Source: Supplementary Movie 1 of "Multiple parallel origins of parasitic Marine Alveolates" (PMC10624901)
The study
The authors collect single-celled relatives of dinoflagellates, some parasitic and some not, sequence their transcriptomes, place them in a phylogenetic tree and ask how parasitism and plastids evolved in the group. Among the material are cultures of newly described colourless flagellates that feed on other eukaryotes.

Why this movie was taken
It is part of the basic description of one new species, Eleftheros xomoi, isolated from the surface of a brain coral in Curaçao. It shows live, unstained cells by light microscopy; the paper describes DIC optics (40× or 63× objectives) for living cells, but not which was used here. No fluorescent marker; the blue is not a label. Single panel with black borders. Cells are about 3.6-4.8 µm long. Cultures also contained a prey flagellate (Procryptobia sorokini) and bacteria, so not every object need be E. xomoi. Strain, frame interval and scale bar are not given; many frames in the file are repeats.

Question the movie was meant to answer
What do living cells of this species look like, and how do the cells and their flagella move?

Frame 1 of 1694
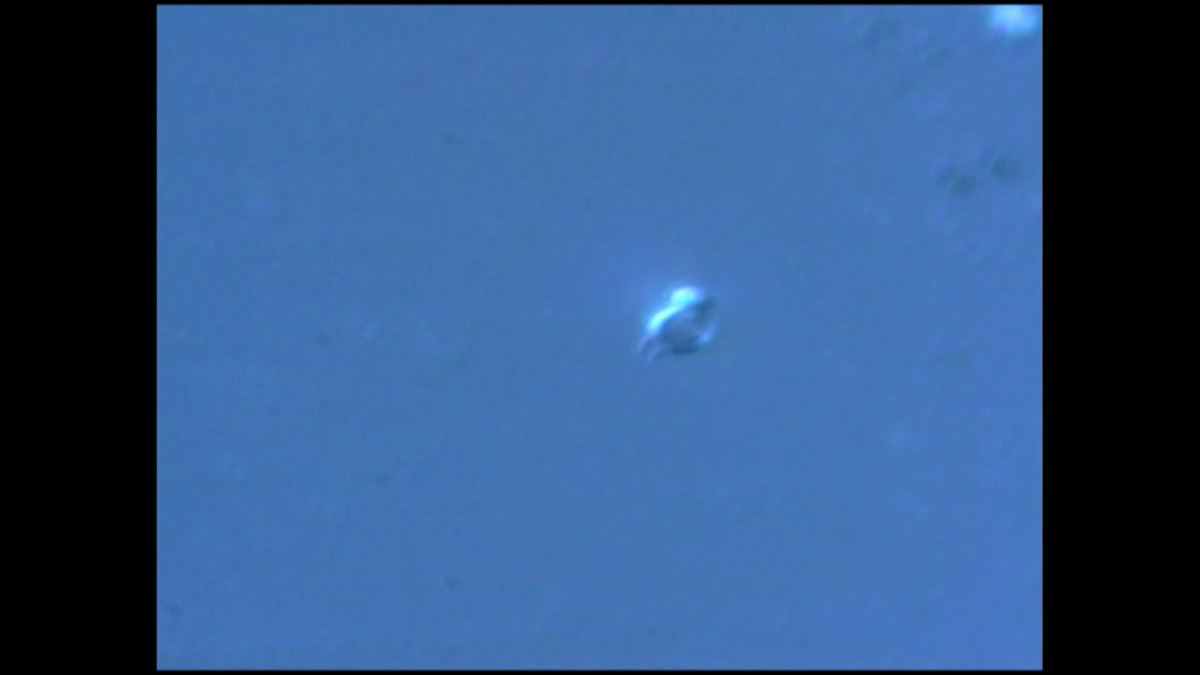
The subject is probably a single living *Eleftheros xomoi* cell, a colourless predatory relative of dinoflagellates. With no photosynthesis to rely on, a flagellate like this has to meet and eat other eukaryotes, so its motility is part of how it feeds. In related alveolates, two flagella arise from basal bodies near each other and often beat differently. Dynein motors, powered by ATP, slide the axoneme's microtubule doublets to produce bending waves. At a few micrometres long the cell has almost no inertia, so it moves only while something drives it. Flattened membrane sacs, the alveoli, typically support the surface in this group, but they are too thin to resolve here.

The cell is compact and roundish, with a bulge or lobe on one side. Unstained contrast comes from refractive index differences, so the strong relief along that edge cannot be assigned to a particular organelle. Two fine, curved threads project from the opposite end of that bright edge and are probably parts of flagella, though their full lengths and insertions are not visible. One still cannot show whether the cell is swimming, attached or resting. The blurred body at the field's edge could be another *Eleftheros*, a *Procryptobia* prey cell or debris. The coming frames should show how the flagella beat and whether they move the cell.

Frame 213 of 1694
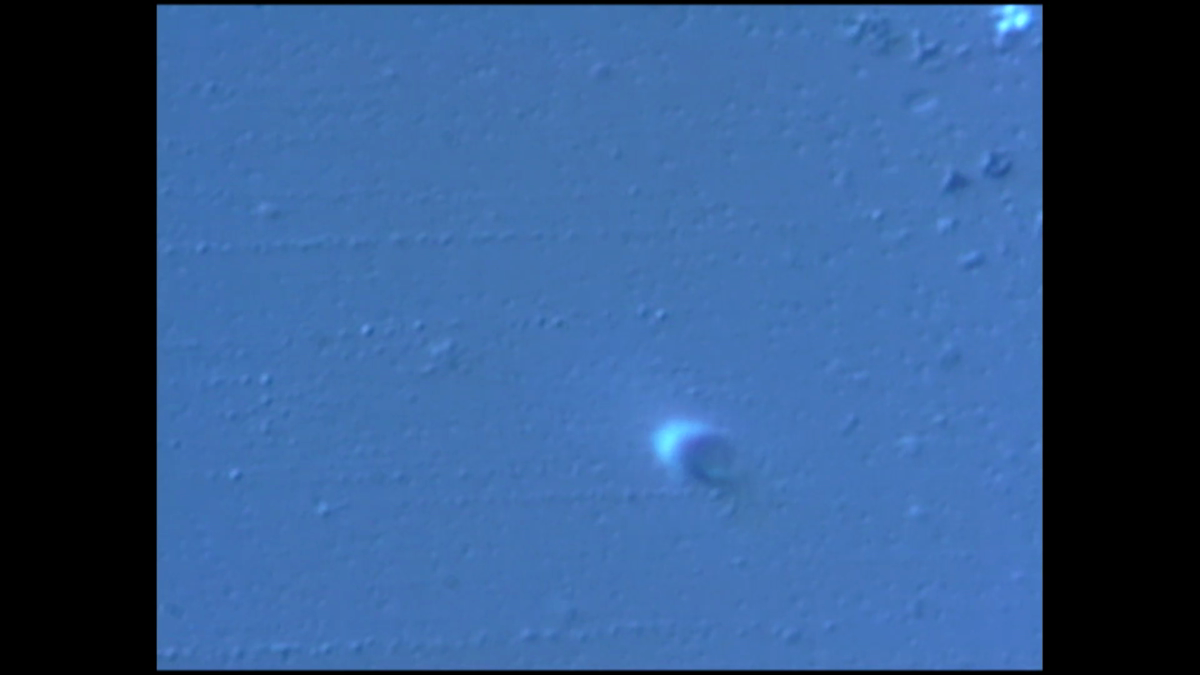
The cell swims in closed circles, always turning clockwise as viewed, so it covers a long path but stays in one small patch. It completes about four and a half turns. The first three laps are tight, about 8 µm or two body lengths across, each taking about 30 frames; the path then widens to about 13-17 µm. The particles on the surface stay put, so this is self-propulsion of about 0.7 µm per frame, with no pause. A steady turning torque from unevenly beating flagella would bend the path this way.

Its outline changes between round, elongated and notched crescent, but each shape returns at the same heading on the next lap. That means the cell mostly keeps one face toward us and turns in the plane, while the optical relief stays fixed; rolling about its long axis is not needed. The related early-branching dinoflagellate *Psammosa* swims in tight circles without rotation on a surface, but rotates in open water (PMC3377698). This cell is sometimes sharp together with the particles and sometimes not, so it is probably close to that surface but not always on it.

The fine threads lie at the rear as it travels, so they are probably trailing flagella. No prey encounter is seen. The granular clump at the field's edge is stationary and is probably an aggregate.

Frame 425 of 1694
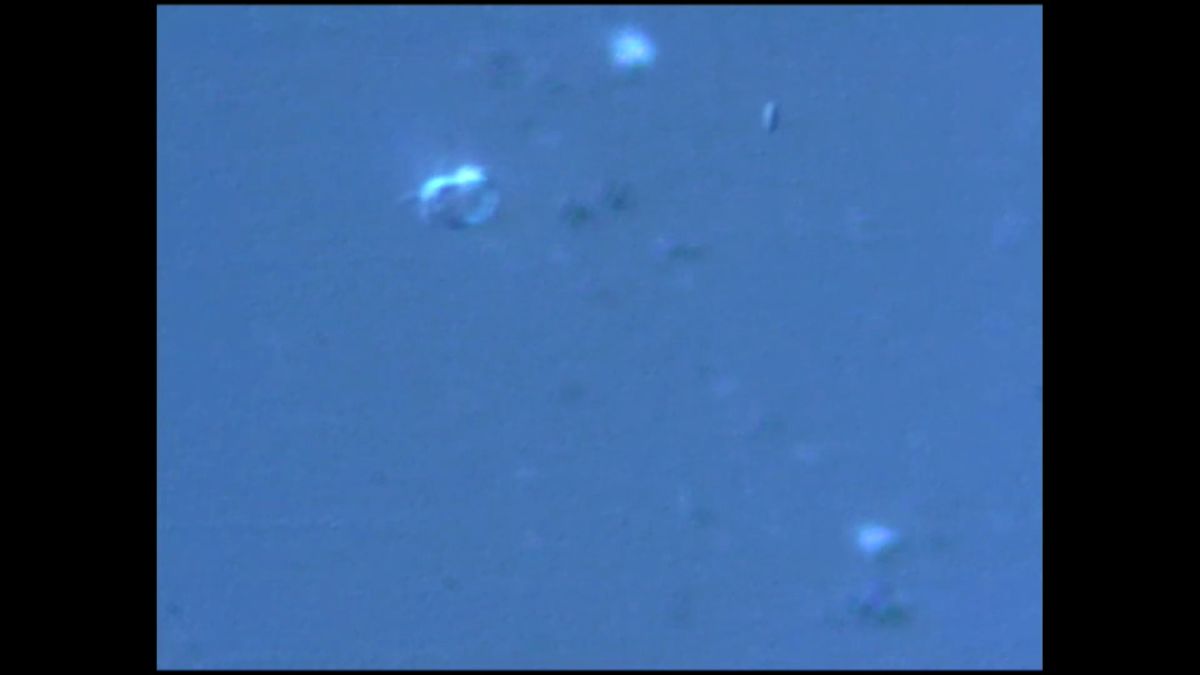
The cell keeps circling without a pause and completes about five more clockwise turns. After one wide lap, about 15-17 µm across, the circles settle to roughly 8-10 µm, about two body lengths, and their centre moves nearer the granular clump. Its apparent jumps across the field come from repositioning the view, because the clump and particles shift with it. Measured against the clump, the cell still covers about 0.8 µm per frame. Tethering therefore cannot explain its staying in this patch; a path that closes on itself can.

The bright two-lobed edge swings from upright through oblique to side-on as the heading changes, and repeats this each lap. That again fits in-plane turning by a cell that keeps the same face toward us. The flagella must be producing thrust and turning torque together. Circling near one spot could let a predator search it thoroughly, but it could equally be a side effect of swimming near a glass surface; no feeding is seen.

The sharp cell now shows fine threads, probably flagella, at one end of its indented bright edge, repeating the opening view. The surface is blurred, so the body's middle lies at a different depth. The small, stationary rod nearby is probably a bacterium.

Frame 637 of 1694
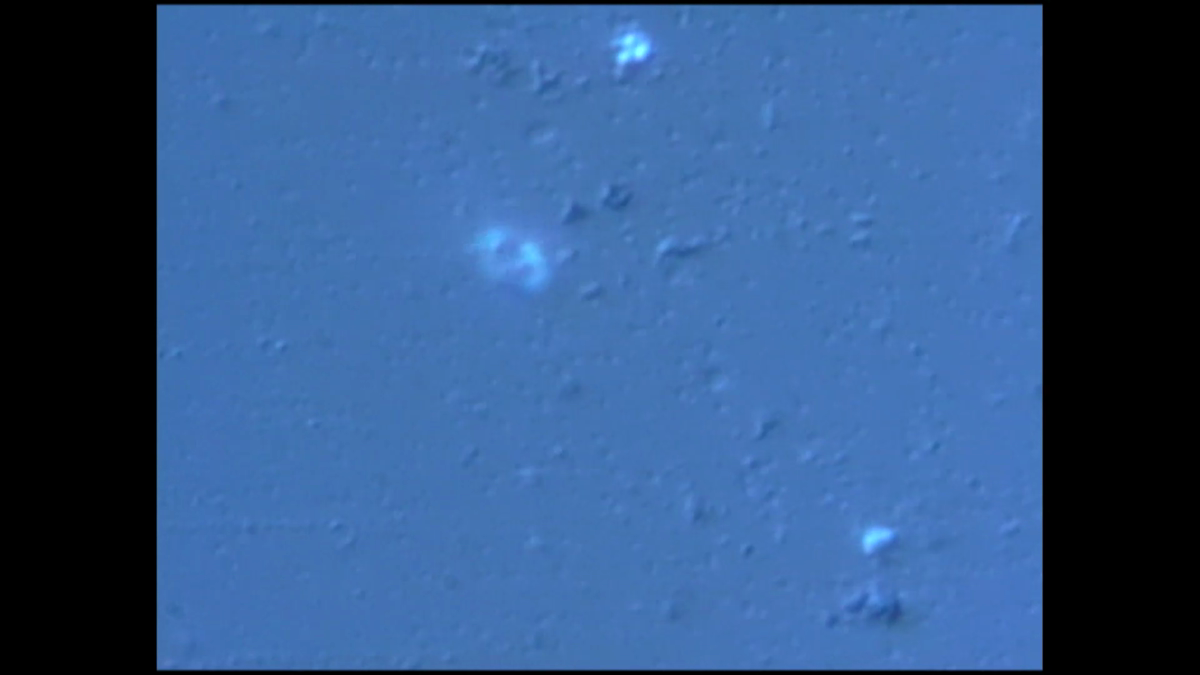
The cell, now labelled as *Eleftheros xomoi*, continues its tight clockwise circles, making nearly two more laps about 7-8 µm across at the same pace as before. Its stillness while the label is shown is a held image, not a resting phase. Moving around a ring much wider than its own body, with its heading turning all the way round, makes a lasting tether unlikely.

Against the 4 µm bar the body is about 4 µm long. As it turns it passes from the notched side view to a compact oval, the same sequence seen at these headings on earlier laps, so the shapes are views of one asymmetric cell turning in the plane. In the oval, two bright lobes separated by a notch flank the darker body. A faint thread trailing from one lobe is probably a flagellum. The ring-like detail inside could be a nucleus or vacuole.

In the held image, cell and surface are reasonably sharp together, so the cell is close to the surface. It ends blurred while the particles are sharp, so its depth may vary a little. Unequal flagellar beating could drive the circling, but the beat is unresolved and no feeding is seen.

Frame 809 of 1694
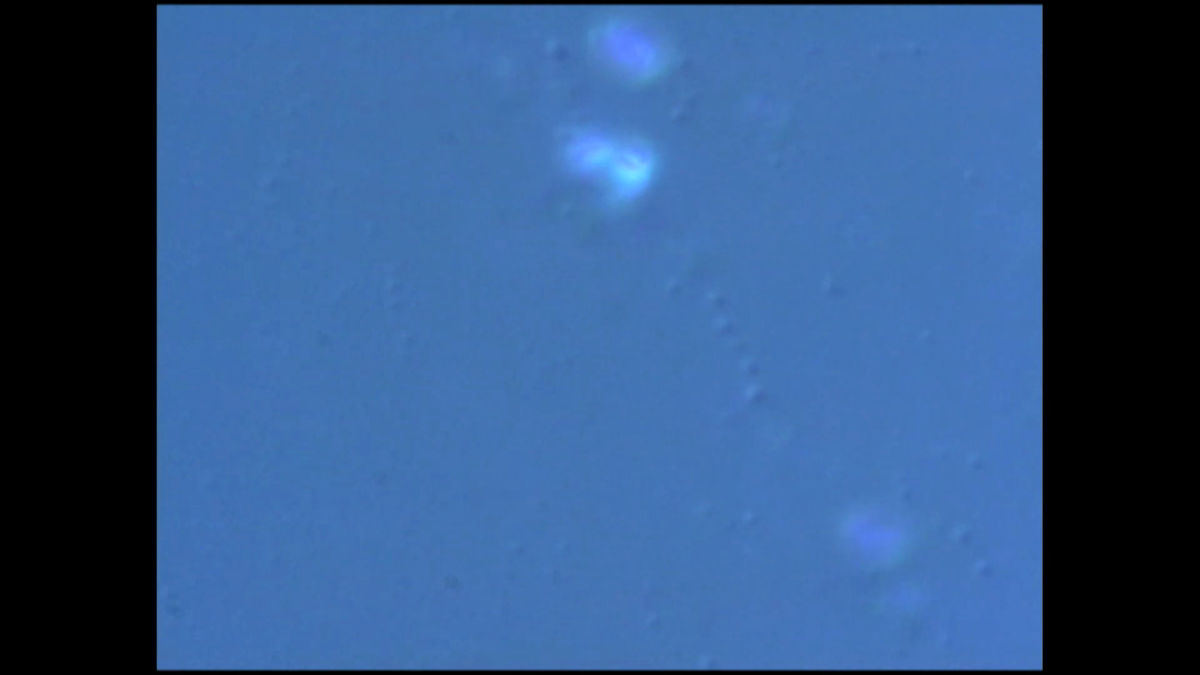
The cell widens its circle and then tightens it again, still turning clockwise, so its search path spirals over a larger patch and closes back in. One loop is about 17 µm across, the next about 12 µm and the last about 9 µm, nearly three turns in all. The particles and granular clump hold their places, so the displacements are its own. It swims about 110 µm yet ends within two body lengths of its start. A changing balance between thrust and turning torque would alter the circle's width while keeping its direction.

The wide loop takes it close to the clump, and later it passes over the dark bodies on the surface without stopping; it meets no visible prey.

The dark disc with a notched edge, the ridged two-lobed face, the crescent and the broken ring recur in the same order with heading, partly altered by focus. They are therefore probably one side of the cell turning in the plane, not rolling. A thread beside the notched edge lies toward the rear, as a trailing flagellum would.

The cell and stationary rod are sharp while the surface is blurred, so both sit slightly away from it. At the end other specks are sharp, probably on the opposite glass surface, suggesting a thin layer of water between.

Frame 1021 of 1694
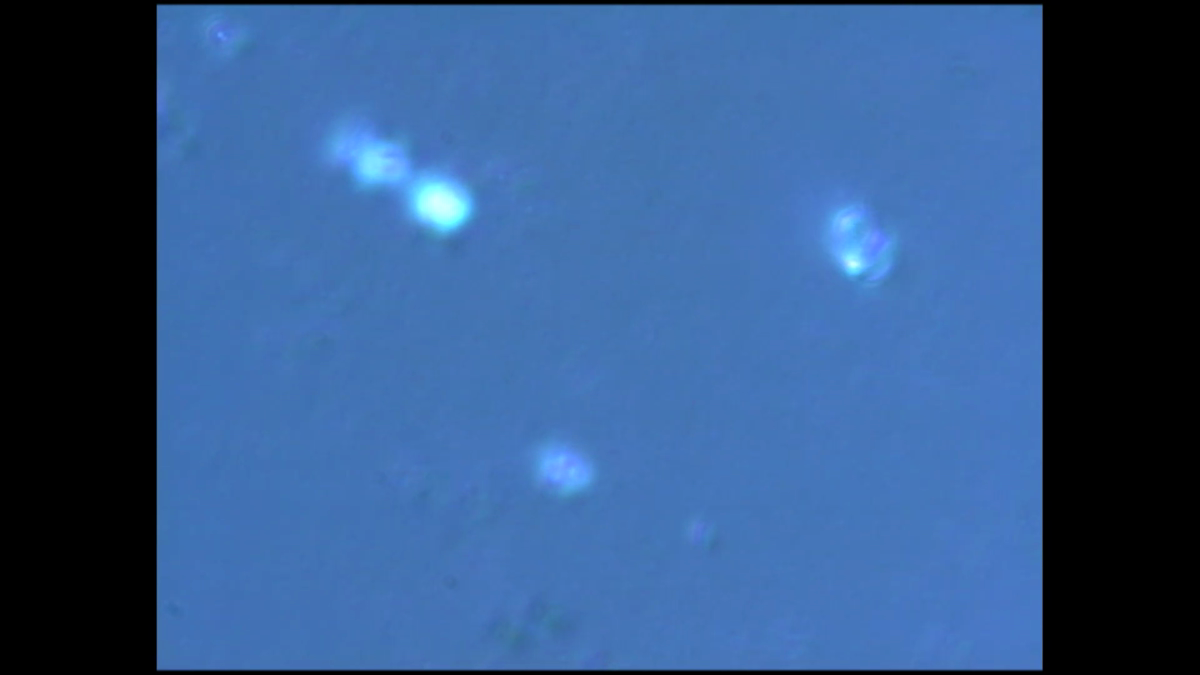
A cell sweeps one broad loop and then almost stops travelling, pivoting in place. The clump, rod and dark bodies are the same as before, so this is the same patch with the view shifted. A cut probably precedes this stretch, because the cell has jumped about 16 µm at once, so it could be another individual.

It now turns counterclockwise as viewed, the reverse of the earlier circling. The loop spans about 19 µm, at roughly half a micrometre per frame. An opposite side facing us, or swimming under the other glass surface, could reverse the sense; so could a change in flagellar beat.

Midway it passes the clump, and its leading lobe reaches the small rod, probably a bacterium. Both are in focus and overlap for about ten frames, so they probably touch. The cell swings past and leaves the rod in place, with no uptake. That suits a eukaryote-eater, but one contact proves no preference.

Fine threads lie behind the body on each leg of the loop, so the flagella trail. Back near a spot it had crossed earlier, the cell slows to about a tenth of a micrometre per frame and turns through most of a circle, so its flagella then yield torque with little thrust. The final two-lobed outline is partly defocus, so it is not evidence of division.

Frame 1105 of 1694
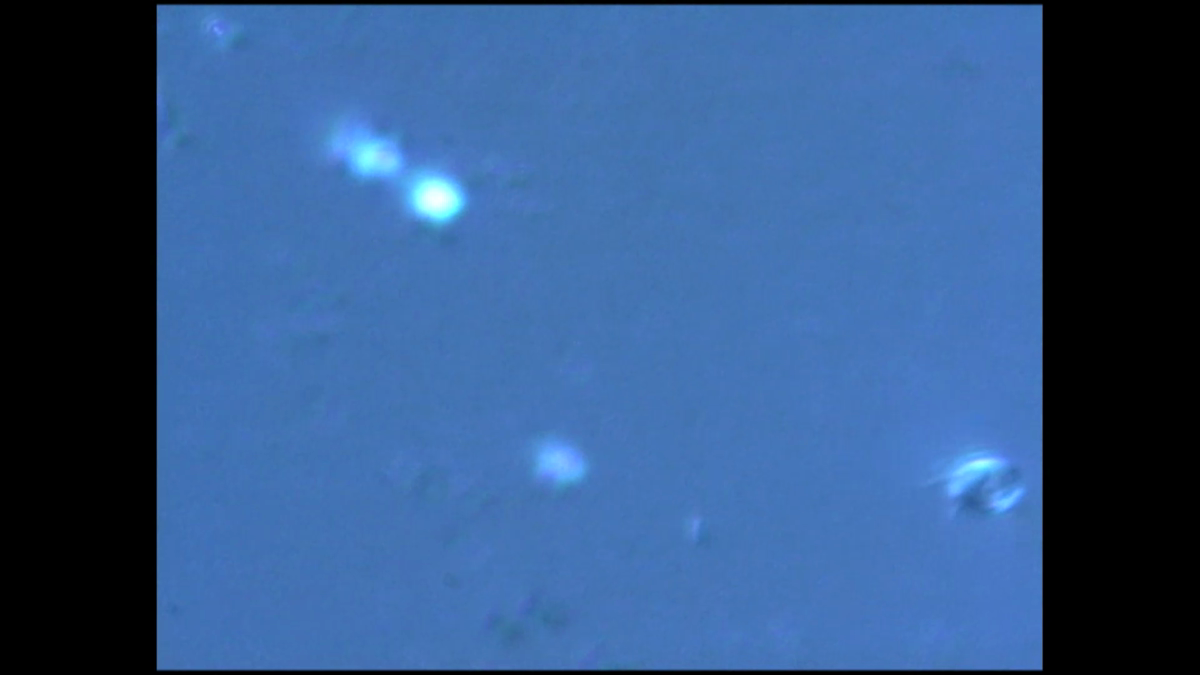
The cell switches from turning nearly in place to swimming away, so it alternates local reorientation with runs. It first finishes its counterclockwise pivot while shifting less than about half a body length, then leaves on a curved path of about 21 µm, speeding up from about 0.1 to 0.6 µm per frame. The clumps and rod stay in place, so this is self-propulsion.

Fine threads, probably flagella, project from one end. During the run they point backward along the path, first when the cell heads one way and again after its course has bent, so they trail the body. In colponemids, predatory alveolates too, both flagella are directed backward and drive propulsion (PMC13128348). The parallel lines in the last view may be two flagella or one recorded at successive beat positions. A shift in their beat probably turns mostly torque into thrust.

In focus, the body is a single oval, further evidence that the earlier two-lobed outline was not division. Rounded inclusions inside could be the nucleus, vacuoles or food, but no feeding is seen.

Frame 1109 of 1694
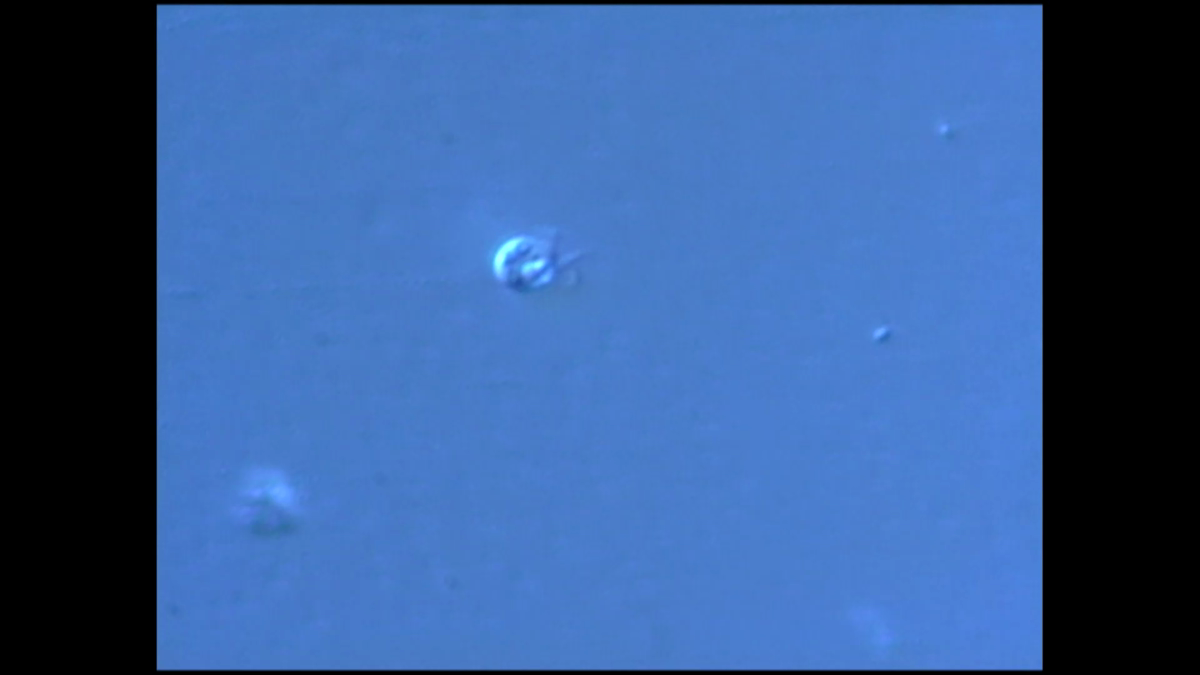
The movie has cut to another field, so this may be a different *Eleftheros* cell, and the change of position and surroundings is not swimming. The cell does not visibly move in this brief stretch, but repeated frames could explain that, so it need not be resting.

This view gives the clearest sign so far of how the flagella are arranged. Two fine threads diverge in a V from one end of the rounded body, opposite its bright curved edge. They are probably two flagella arising close together, as neighbouring basal bodies would produce, though one flagellum caught at two beat positions could look similar. Two flagella beating in different directions could supply the uneven thrust and torque inferred earlier.

Inside, a refractile lobe beside darker patches could be a vacuole, ingested food or surface relief. The small specks nearby are probably bacteria, and the blurred bodies may be cells or debris. No feeding is seen.

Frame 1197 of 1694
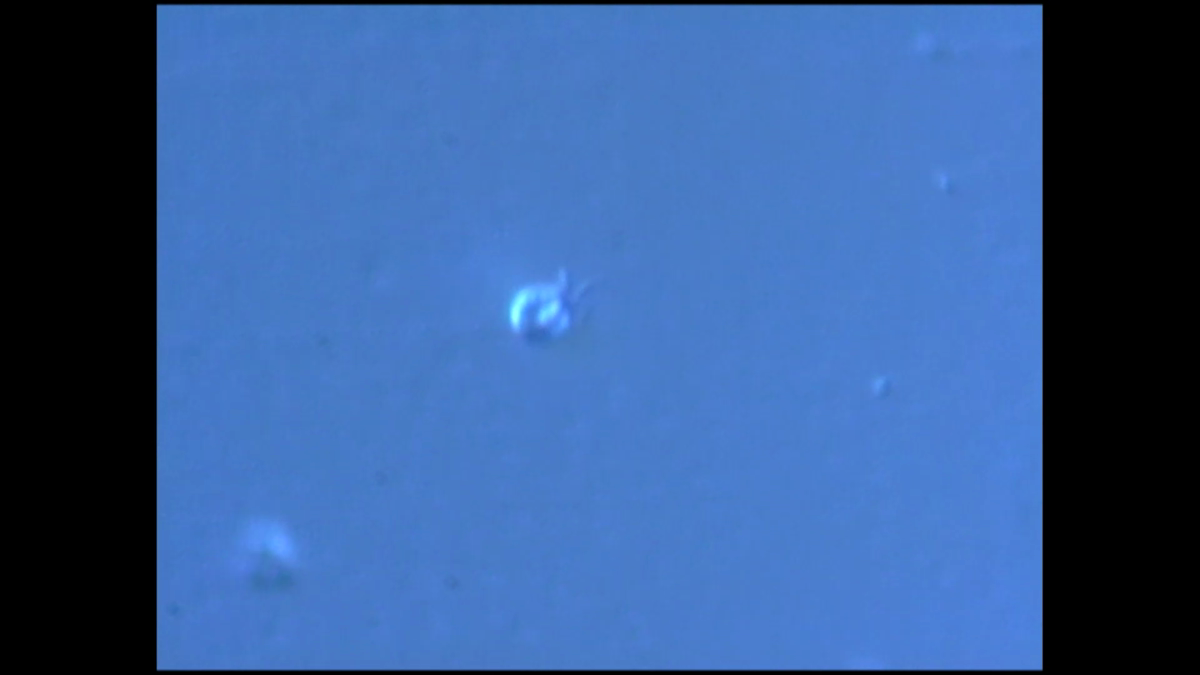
The cell is holding its place while its flagella keep beating, a different behaviour from the circling seen in the earlier field. Measured against the specks, which shift with it when the view is moved, it creeps only about a quarter of a body length, roughly 1 µm, toward its flagellar end. The bright edge and the internal bar both swing by several degrees the same way, so the body also pivots slightly in the plane, without rolling.

The near thread stands upright in one view, leans outward in the next stored one and then lies along the end of the body. The outer thread keeps nearly the same slant, apart from following the pivot. Their separate behaviour strengthens the case for two flagella that beat differently. The near one changes within three frames, too quickly for its rate to be read.

Flagella that move with so little travel suggest a weak attachment to the glass or nearly balanced forces; no attachment is visible. *Psammosa*, a related predator, also rests on surfaces while its posterior flagellum beats (PMC3377698). Such beating stirs water, but no particle is drawn in, and related colponemid predators make no feeding current (PMC13128348). The softer internal detail at the end is mostly a focus change.

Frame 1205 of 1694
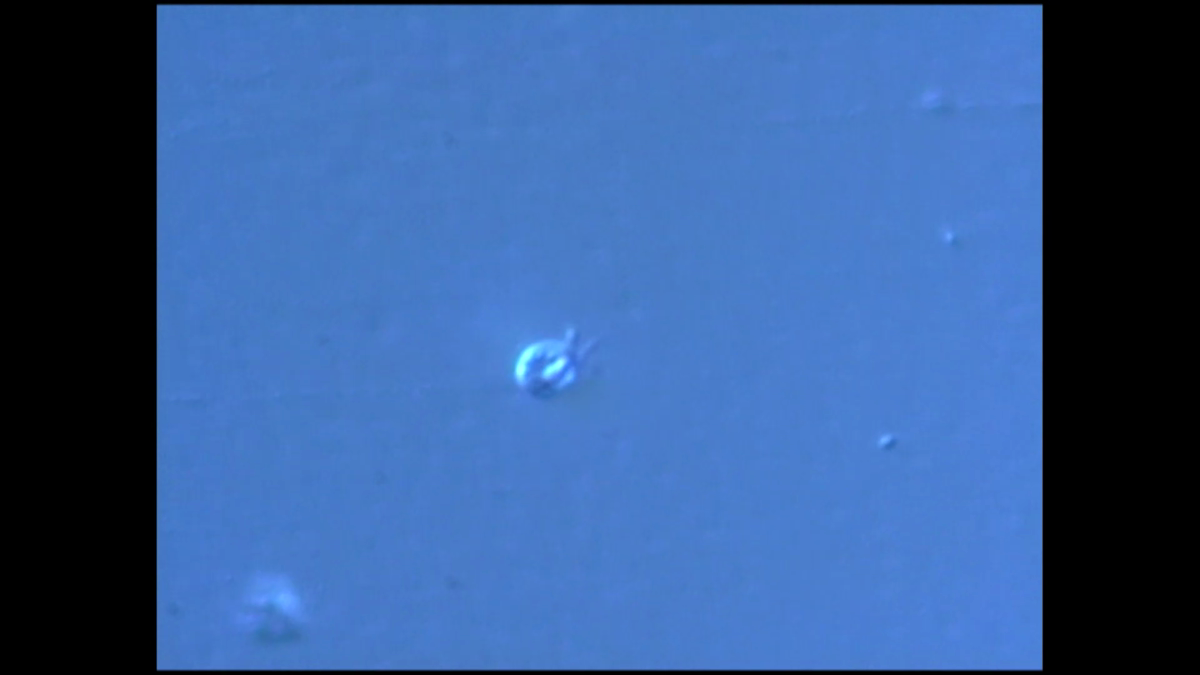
The cell stays where it was, and its sideways position against the specks does not measurably change. Cell and specks shift together by about one body length, so that movement belongs to the view. The bright curved edge also keeps its orientation, so the body is not rolling.

Refocusing brings the cell, the specks and fine lines, probably scratches on the glass, into sharper view together. The cell therefore probably lies very close to that surface, which makes weak adhesion more plausible as the reason it stays put, though no contact is resolved.

The two probable flagella show the same V at the start and end. They are indistinct midway, but the specks smear then too, so this cannot be read as a beat. Sharper focus restores the elongated refractile body and darker patches inside, supporting the earlier view that their softening was optical. They could be a food vacuole, nucleus or surface relief; no feeding is seen.

